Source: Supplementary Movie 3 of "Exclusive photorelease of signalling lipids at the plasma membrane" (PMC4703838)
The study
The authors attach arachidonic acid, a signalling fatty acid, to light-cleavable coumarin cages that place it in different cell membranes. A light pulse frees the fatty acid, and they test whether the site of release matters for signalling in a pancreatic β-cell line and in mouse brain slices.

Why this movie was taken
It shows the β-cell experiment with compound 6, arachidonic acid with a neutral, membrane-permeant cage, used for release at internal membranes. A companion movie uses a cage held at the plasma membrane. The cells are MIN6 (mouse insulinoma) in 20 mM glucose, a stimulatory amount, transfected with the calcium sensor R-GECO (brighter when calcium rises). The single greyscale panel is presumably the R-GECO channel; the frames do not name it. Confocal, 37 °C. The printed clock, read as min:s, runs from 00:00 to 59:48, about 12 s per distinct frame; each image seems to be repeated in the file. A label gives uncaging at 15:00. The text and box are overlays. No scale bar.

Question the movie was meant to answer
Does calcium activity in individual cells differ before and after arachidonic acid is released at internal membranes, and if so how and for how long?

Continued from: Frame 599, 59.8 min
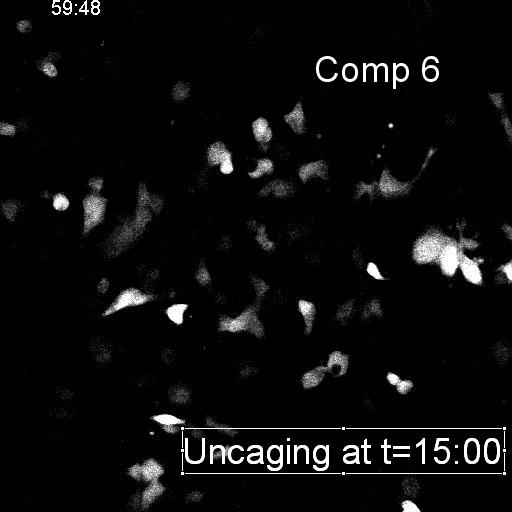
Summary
MIN6 cells in stimulatory glucose generally burst because metabolism closes K-ATP channels, depolarisation opens voltage-gated calcium channels, and pumps and ER uptake then clear calcium. R-GECO showed steady, irregular activity for all 15 baseline minutes: the right member of the pair flared every one to two minutes, the branched central structure was saturated about three quarters of the time, and other cells stayed level. Neighbours often fired together, but the field never fired as one.

Within 6 to 12 s of the pulse a separated subset brightened, including the isolated upper cell, the rounded cell above centre and the box-shaped cell, beyond anything they did at baseline. Most faded within a minute. From about 16:00 to 19:20 firing fell to roughly an eighth to a sixth of its baseline rate, with only a few cells still spiking. The branched structure proved to be two cells: its left body resumed at 19:30, its right lobe only at 27:48. Cells above centre began to return at 31:36 to 37:30. Cycling then continued to the end, but many cells were slower, and the box-shaped and process-bearing cells stayed level below baseline. A transient block of excitability or calcium entry is plausible; the movie does not show the mechanism.

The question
Yes for timing, only partly for cause. Calcium activity changes in three stages: a brief rise in some cells (15:06 to about 16:00), a widespread lull of about four minutes in the first cells to recover and up to about 20 in others, and then a rhythm still altered at 59:48. Large calcium steps stayed at about half the baseline rate from 36 minutes on. The right lobe fired plateaus up to nearly two minutes long, mostly four to six minutes apart, the round cell below went from bursts every two to three minutes to about every six, and a left-edge cell held plateaus of two to three minutes. The pair kept its late baseline interval of about two minutes. Baseline activity was stable, so simple run-down does not explain the abrupt lull, though it may add to the later slowing.

In the companion movie, with release at the plasma membrane, the first rise was wider (about 45% of the cell area rose by half or more at 15:12, against about 16% here). A lull of similar depth followed, but activity later returned to or above its own baseline level. The lull is therefore not unique to internal release; the selective first rise and lasting slowing may be, but one movie of each cannot decide, and that baseline was itself less steady. This movie has no light-only or cage-only control. In other MIN6 work, ultraviolet light alone and a coumarin-caged phosphate left oscillations unchanged (PMC6419925), which makes those causes less likely but does not replace the control.

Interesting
First, neighbours that fired together before release often separated afterwards. The two cells of the branched structure went from a correlation of 0.87 to 0.46 at 24 to 36 minutes and back to about 0.70, the elongated lower-left cells from 0.90 to 0.20, and the left-edge pair from 0.87 to 0.20 and back to 0.90; an upper-right pair did not change. Freed fatty acid may have weakened gap junctions, or cells may simply have recovered at different times. The separation is clear, its cause is not. Dye transfer or paired recording before and after uncaging would test it.

Second, the process-bearing cell responded from its tips. A dot at the far end of a thin process lit by 15:12, the shaft next, and the cell body only by 15:30. The dot then kept nearly the same brightness to the end while the body rose and fell, and the shaft broke into separate dots by 32:00. The process probably beaded and sealed off with its calcium high, though a faint trace of it existed before. I am fairly confident of the order, less of the sealing. Membrane-labelled z-stacks and bleaching one dot to look for refilling would decide.

Third, the immediate responders were not the most active cells: the isolated upper cell flared while the branched structure kept falling. Resting calcium, ER store filling or cage uptake may set the response. Measuring coumarin fluorescence per cell before uncaging, and emptying ER stores, would test this.

